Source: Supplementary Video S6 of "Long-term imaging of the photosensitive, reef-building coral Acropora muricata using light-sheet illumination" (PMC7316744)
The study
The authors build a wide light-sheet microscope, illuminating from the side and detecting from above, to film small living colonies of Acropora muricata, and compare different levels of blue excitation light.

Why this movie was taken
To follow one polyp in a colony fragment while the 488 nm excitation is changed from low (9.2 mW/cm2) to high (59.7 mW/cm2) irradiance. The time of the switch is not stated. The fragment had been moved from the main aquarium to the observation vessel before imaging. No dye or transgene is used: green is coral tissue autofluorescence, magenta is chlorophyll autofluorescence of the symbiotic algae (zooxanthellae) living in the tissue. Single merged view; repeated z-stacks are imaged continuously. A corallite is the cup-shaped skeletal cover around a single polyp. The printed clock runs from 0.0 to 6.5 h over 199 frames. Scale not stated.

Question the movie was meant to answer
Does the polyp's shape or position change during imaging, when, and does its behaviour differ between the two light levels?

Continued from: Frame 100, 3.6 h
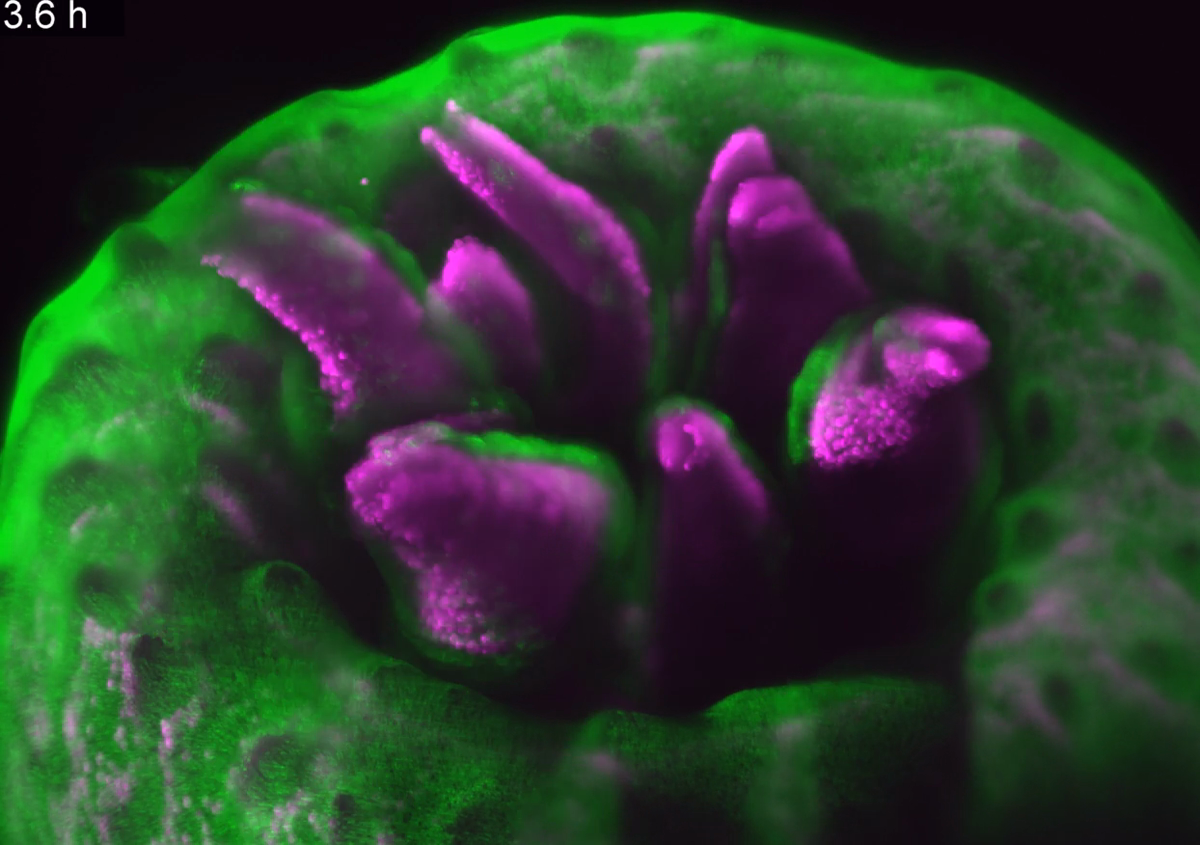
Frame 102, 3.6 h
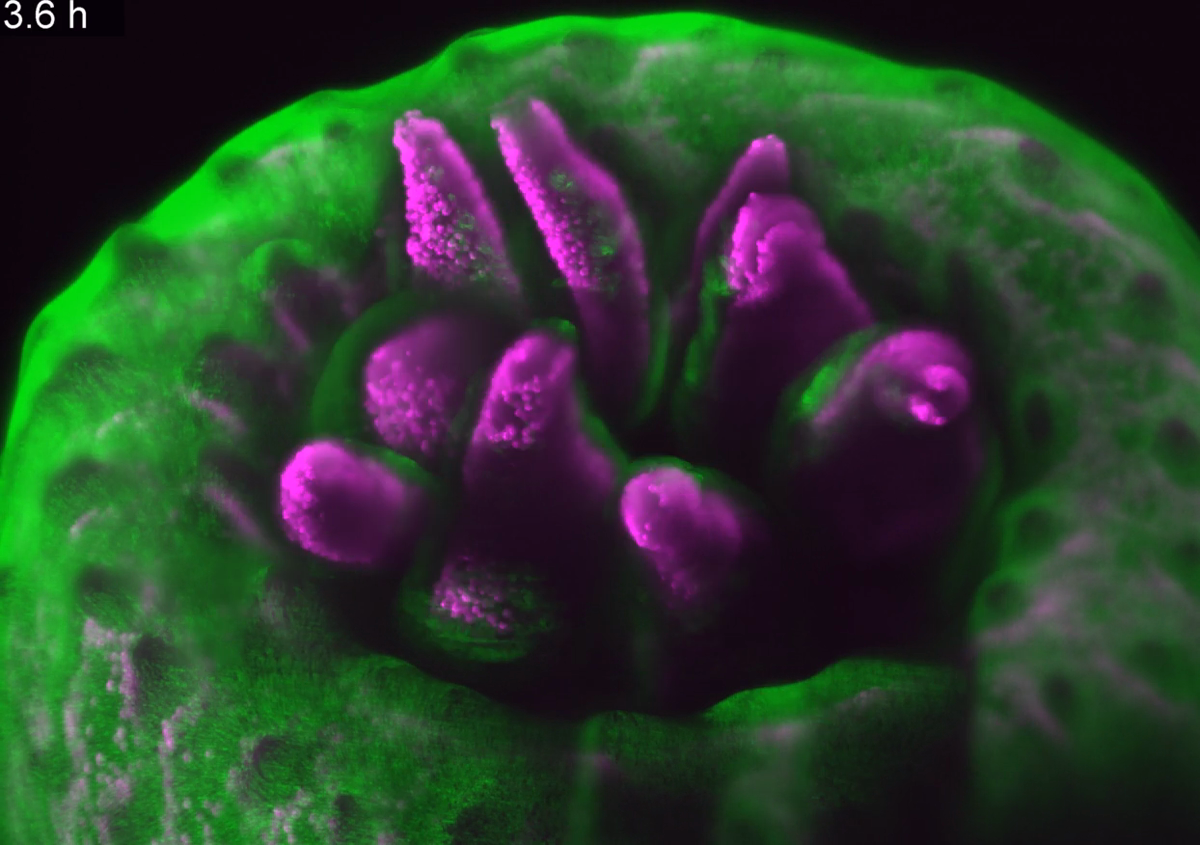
The polyp keeps its crown open while its tentacles shorten and extend out of step, over about four minutes. The slender far tentacle that had shortened re-extends in the first stack interval. The broad near lobe also separates into two, so a second tentacle had indeed been folded against or hidden behind the first. In the next interval one of these leans out toward the side wall and the other rises into a tapered finger. The large tentacle beside them apparently shrinks from rim-length to a rounded lobe, and the one near the centre becomes blunter.

Local contraction of longitudinal muscles probably shortens each tentacle, and its displaced water may help neighbours refill through the shared gastrovascular cavity, though no flow is visible.

The re-extended tentacle shows dense face-on zooxanthellae, so my link between such beads and shortened gastrodermis was too strong; orientation and lighting matter too.

Activity now involves much of the crown, yet far tentacles stay extended. A response to stronger light remains possible, but this is not coordinated withdrawal.

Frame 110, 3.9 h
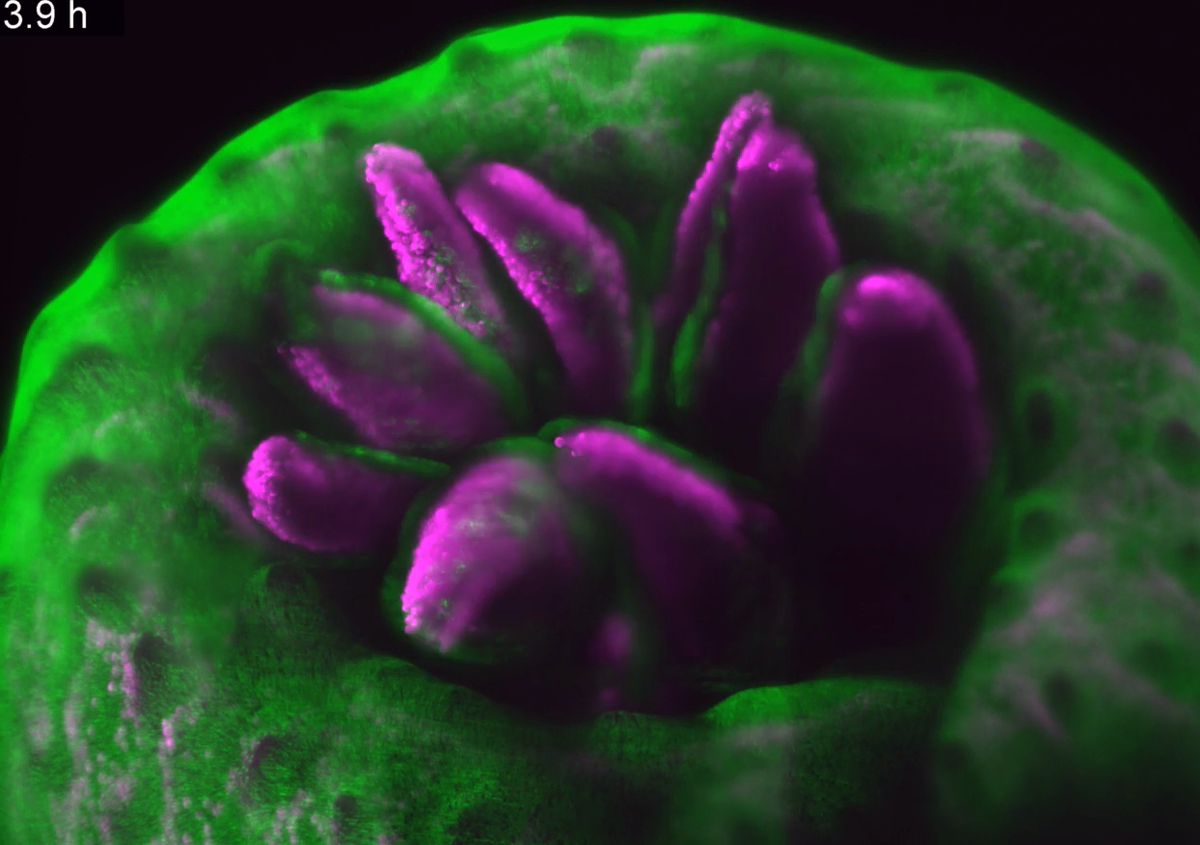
The polyp spreads its far and side tentacles again while the near ones keep bending inward, so the local shortening has not grown into a withdrawal. The second far tentacle contracts to a blunt lobe within about two minutes, then takes several more to lengthen. The large tentacle at the right wall folds toward the near rim, stays down for a few minutes, then lifts and stands as a plump finger. Quick shortening with slower recovery fits local muscle contraction, then relaxation and refilling from the gastrovascular cavity.

Opposite, the rounded lobe becomes an outward-lying tentacle, so its earlier shortening may partly have been an end-on view. The two near tentacles bend last, one curling toward the rim, the other across the likely mouth region; no prey is seen.

Two host-fluorescent clusters reappear on the far tentacle after it re-extends, so they are probably tissue structures such as stinging-cell batteries, not debris.

Re-spreading weakens the idea that narrowing at 3.6 h began a light response. Motionless tissue shows no brightness step in this interval.

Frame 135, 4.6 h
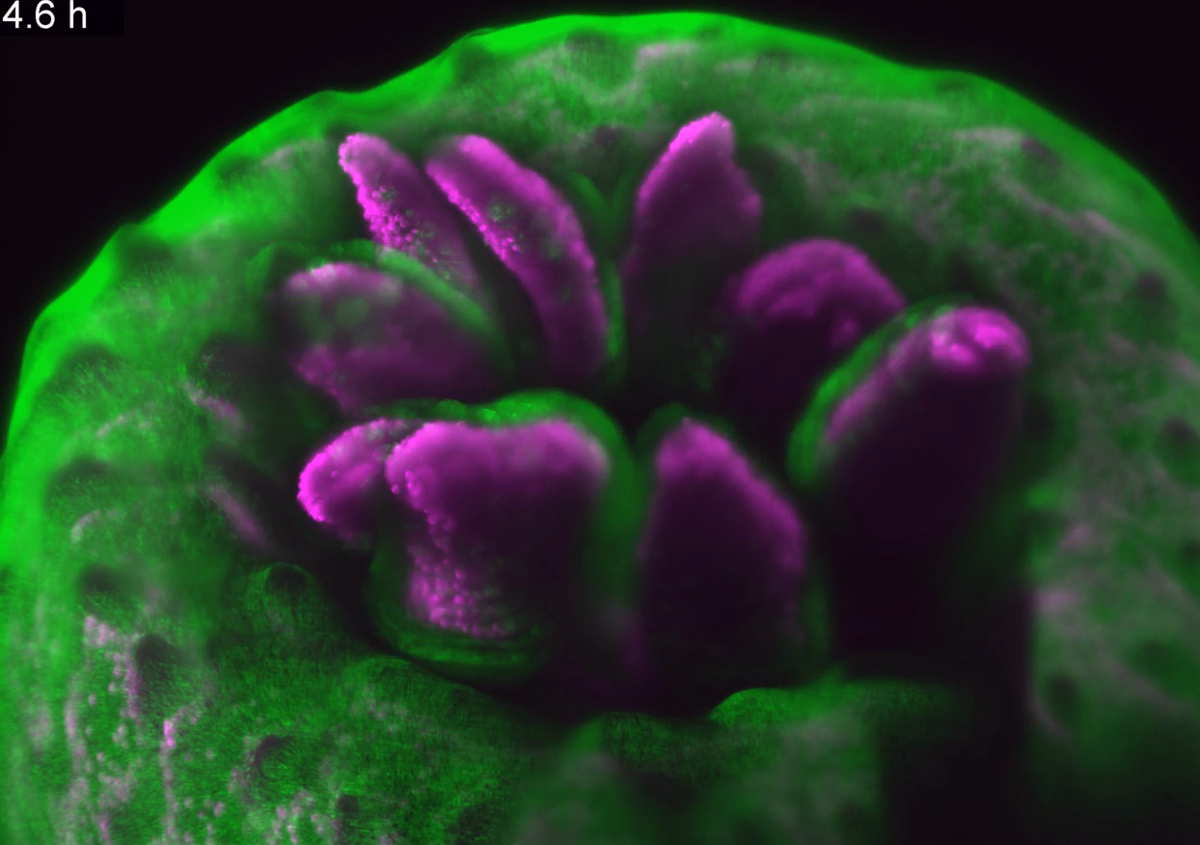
The polyp stays open for another 40 minutes or so while short-lived contractions appear in different parts of the crown, with no whole-crown collapse in any stack. By 4.1 h a far tentacle near the right wall has shrunk to a low lobe as its neighbour stretches to the rim. By 4.2 h it has lengthened, and now the two left far tentacles are short and blunt; both are long again by 4.4 h. The first then ends as a plump lobe once more. Neighbours shortening together suggests that muscle activity can spread locally, probably through the nerve net, without triggering full retraction.

One left-side tentacle turns toward the viewer and shows a round, dark centre, fitting a hollow lumen, though its tip may simply lie outside the imaged stack. Host-fluorescent clusters keep their place on a far tentacle after contraction, strengthening the stinging-cell battery reading.

Tissue brightness on the motionless rims is steady in this interval, so nothing ties these movements to stronger light.

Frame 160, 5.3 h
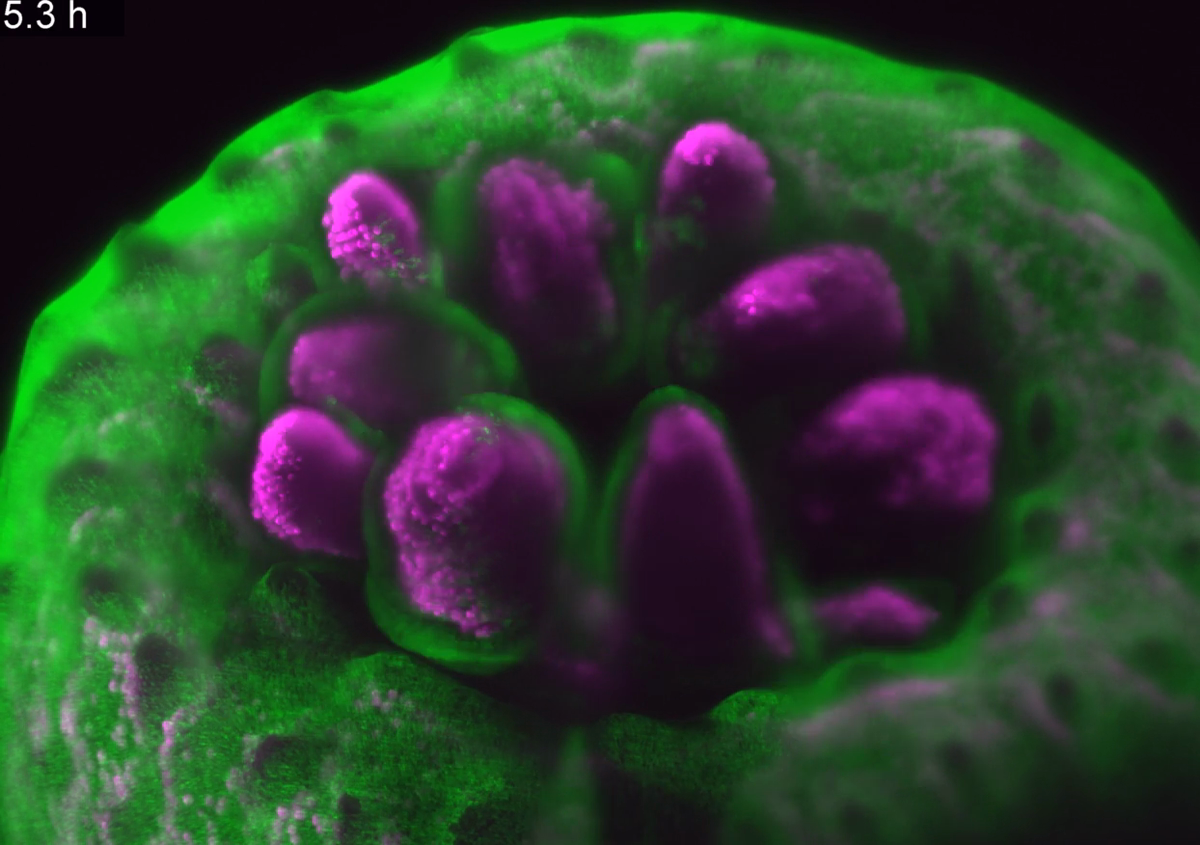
The polyp stays open, but shortening of its far tentacles begins to last, making the crown more compact. The two left far tentacles are still long at 4.7 h. By 4.8 h the first has dropped from view and the second is a club; both regrow only partly, then stretch to nearly their 4.6 h reach at 5.0 h. By 5.1 h they have shortened again together with their right-hand neighbours, and through 5.3 h they do not regain that reach. Earlier shortenings had reversed within minutes. Sustained muscle tone with less water in these tentacles would fit. The second ends with ridged, dimmer chlorophyll inside a broad algae-free margin, probably gastrodermis wrinkling as the tentacle shortens.

The right-wall tentacle instead repeatedly contracts and re-extends. The near rim beside it lights up when it drops and darkens when it rises, so this tentacle's shading is now well supported. A low lobe there, probably another tentacle, appears during its drops.

Lasting shortening could be a mild response to light, but motionless tissue shows no brightness step in this interval and the near tentacles stay plump, so spontaneous activity remains possible.

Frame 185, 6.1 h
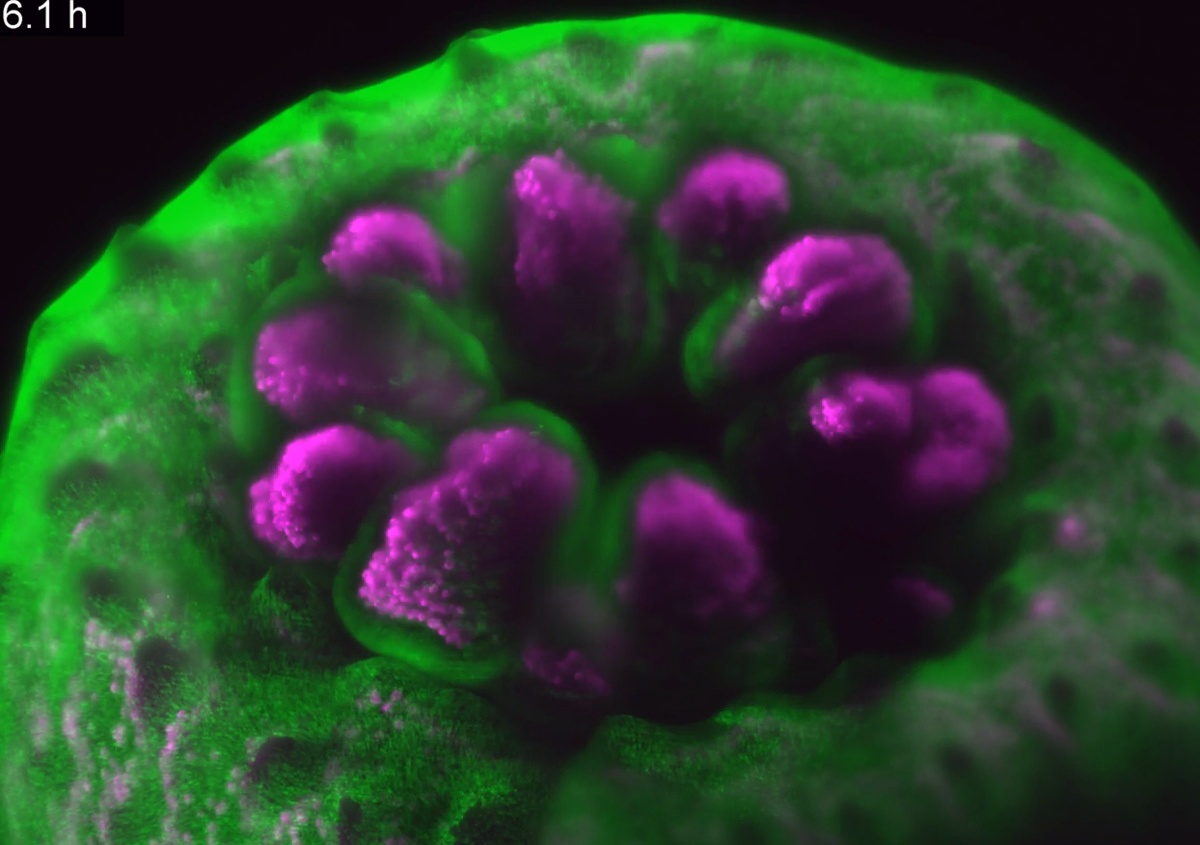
The polyp holds its compact, partly contracted crown for another 45 minutes or so, without withdrawing or spreading wide again. The far tentacles stay blunt, reaching roughly a tenth less far than at 4.6 h, and the tapered near one joins them: it is a rounded lobe by 5.4 h, partly lengthens, drops low around 5.9 h and ends short. As the tentacles draw back, a broad dark gap opens over the oral disc, where the mouth probably lies unlit. Sustained longitudinal-muscle tone, with less water in the tentacles, would explain this. The persistence strengthens the case for a change in posture since about 5.1 h, when shortening stopped reversing within minutes.

Movement within that posture continues. The large left-near tentacle repeatedly folds and smooths, and the right-wall tentacle lengthens by 5.6 h, then shortens. From 5.8 h two lobes stand there, either a fold or a previously hidden tentacle. With the small, low chlorophyll patches, up to twelve tentacles may now be present, as is typical for *Acropora*.

Zooxanthellae remain densely packed, and rim chlorophyll has changed little relative to host signal since 3.1 h, so no obvious bleaching accompanies the shortening. A mild response to stronger light is plausible, but no brightness step falls in this interval.

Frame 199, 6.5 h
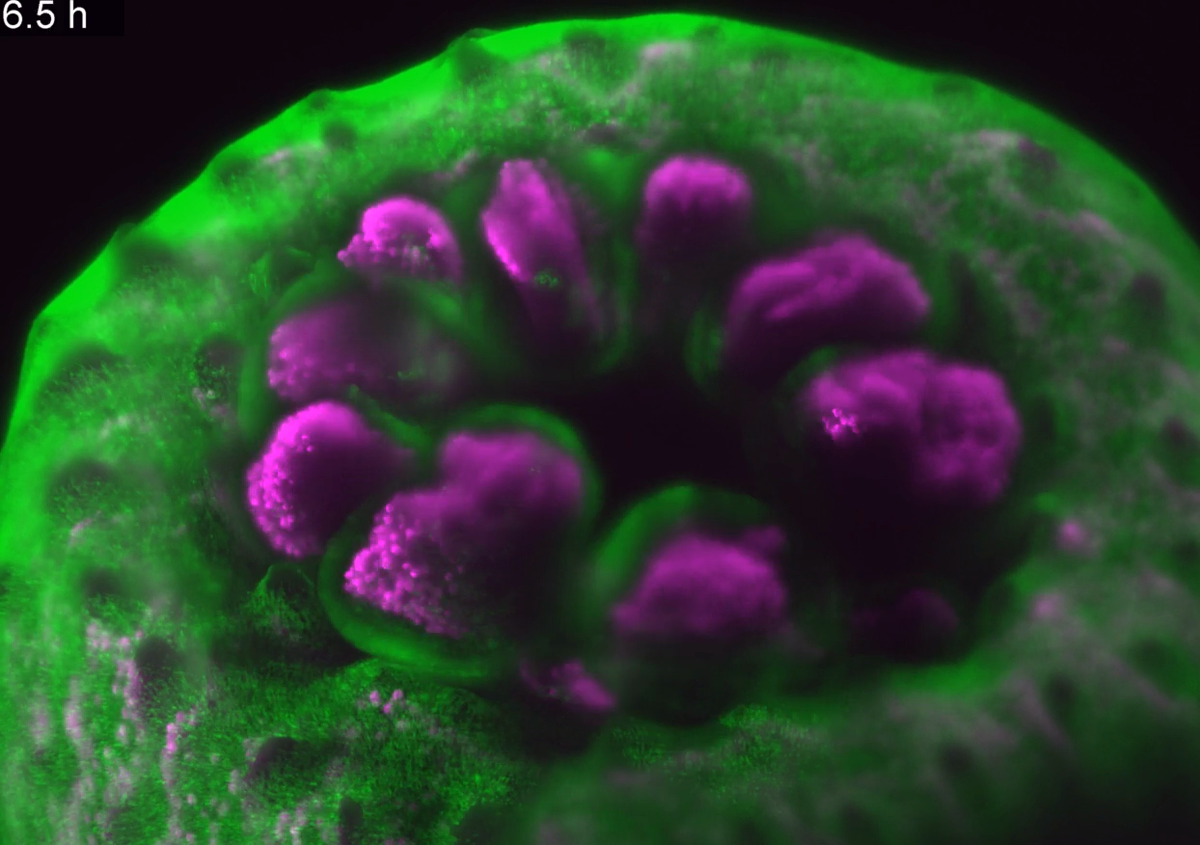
The polyp ends the movie open but compact, with its shortened tentacles still contracting and recovering one or a few at a time. The near tentacle drops to a low dome by 6.3 h, is tall again about four minutes later, and drops once more by 6.5 h. At 6.4 h a left-side tentacle narrows and wrinkles while its large neighbour folds; the first is plump again by the end. Such quick reversals fit local longitudinal-muscle contraction and refilling from the gastrovascular cavity, on top of sustained tone in the far tentacles.

The paired lobes at the right wall twice merge into one wrinkled mass and then show a groove again, which favours a folded tentacle, though two pressed together remain possible. Zooxanthellae stay densely packed, so no bleaching is evident.

Overall, early whole-crown cycling gave way to long extension, then to a compact posture from about 5.1 h. A response to stronger light could explain that last change, but without a datable switch it remains unproven.

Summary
The polyp is a hydrostatic animal. Water in its gastrovascular cavity probably stiffens the body and hollow tentacles, while longitudinal muscles shorten them; neither flow nor muscle is visible. In a sea anemone, tentacles are likewise tube-like extensions of the body with both longitudinal and ring muscles [PMC4088927]. Zooxanthellae line the tentacles beneath an algae-free margin, probably epidermis, so extension also exposes the symbionts to light.

The polyp starts withdrawn in its corallite (0.0 h), emerges by 0.2 h and has an open crown by 0.6 h. Until about 1.4 h it cycles, with abrupt whole-crown withdrawals around 0.3, 0.5 and 1.2 h, each soon reversed. It then stays open, with slender far tentacles at their widest spread around 2.1 to 3.1 h. From about 2.2 h, movement is mainly local: single tentacles or neighbouring pairs shorten and recover, often within minutes. The far tentacles shorten at 4.8 h, reach out once more at 5.0 h, and from about 5.1 h stay short and blunt. Near ones shorten repeatedly, leaving a compact but open crown with a wide central gap at 6.5 h. No whole-crown collapse appears in any stack after 1.2 h.

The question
The movie answers it partly. The polyp clearly changes shape and moves within its corallite, while the cup keeps its form: compare withdrawn (0.0 h), open (0.6 h), partly withdrawn (1.2 h), extended (3.1 h) and compact (6.5 h).

This is Video S6: the other files opened match the published order, and Video S7 shows a different polyp. The legend says this polyp emerges at low and retracts at high irradiance. The lasting shortening from 5.1 h fits that direction, but it is partial, and the frames cannot date the switch. Motionless tissue changes abruptly in brightness at 0.9, 2.1, 2.4 and 3.0 h, with faster stacks from about 3.0 h, so acquisition or display was re-set several times. None of these is a visible sixfold rise, and no step falls near 5.1 h. If the switch was at one of them, the lasting shortening followed about two hours later or more; if camera exposure or display was matched to the light, a later switch would be invisible.

The companion movies help. At constant low light (Video S7), single tentacles also shorten and recover, but that crown stays spread for 6 h. At high light (Video S5), a polyp still emerges and spreads, with one whole-crown contraction at 2.5 h that reverses within minutes. Each is one polyp, so spontaneous activity, a daily rhythm (known in another coral [PMC3089635]) or prolonged confinement could still explain the compact posture. The largest withdrawals came early, when recovery from transfer is a competing explanation.

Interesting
1. Whole-crown contractions give way to local ones. The polyp may be settling after transfer, with nerve-net activity no longer spreading across the crown. The change is clear, the cause uncertain. Test: film several polyps after different rest times, under constant light and with logged light steps.

2. The final shortening, if light caused it, may be slow. In the symbiotic anemone *Aiptasia*, raised light makes polyps contract within a minute, but alga-free polyps do not respond [PMC10587101]. Here the crown stays spread through every visible acquisition change, and lasting shortening comes much later. That would suit a cumulative signal, for example from the algae's photosynthesis, better than a reflex. This is a guess with low confidence, because the switch is undated. Test: log the switch, and compare polyps with and without algae or with photosynthesis blocked.

3. Weaker rim chlorophyll is probably not bleaching. It drops by about a quarter relative to host signal within one stack at 2.1 h, together with a re-set of the imaging, then changes little relative to host signal from 3.1 to 6.5 h. Moderate confidence; display scaling limits any absolute claim. Test: raw intensities, pulse-amplitude-modulated fluorometry and algal counts.

4. Small host-fluorescent, algae-free clusters persist on tentacles through contraction and re-extension (seen from 2.7 to 4.6 h). They are tissue structures, moderately surely, and possibly stinging-cell batteries, less surely. Test: stain nematocysts and image the same tentacles at higher resolution.

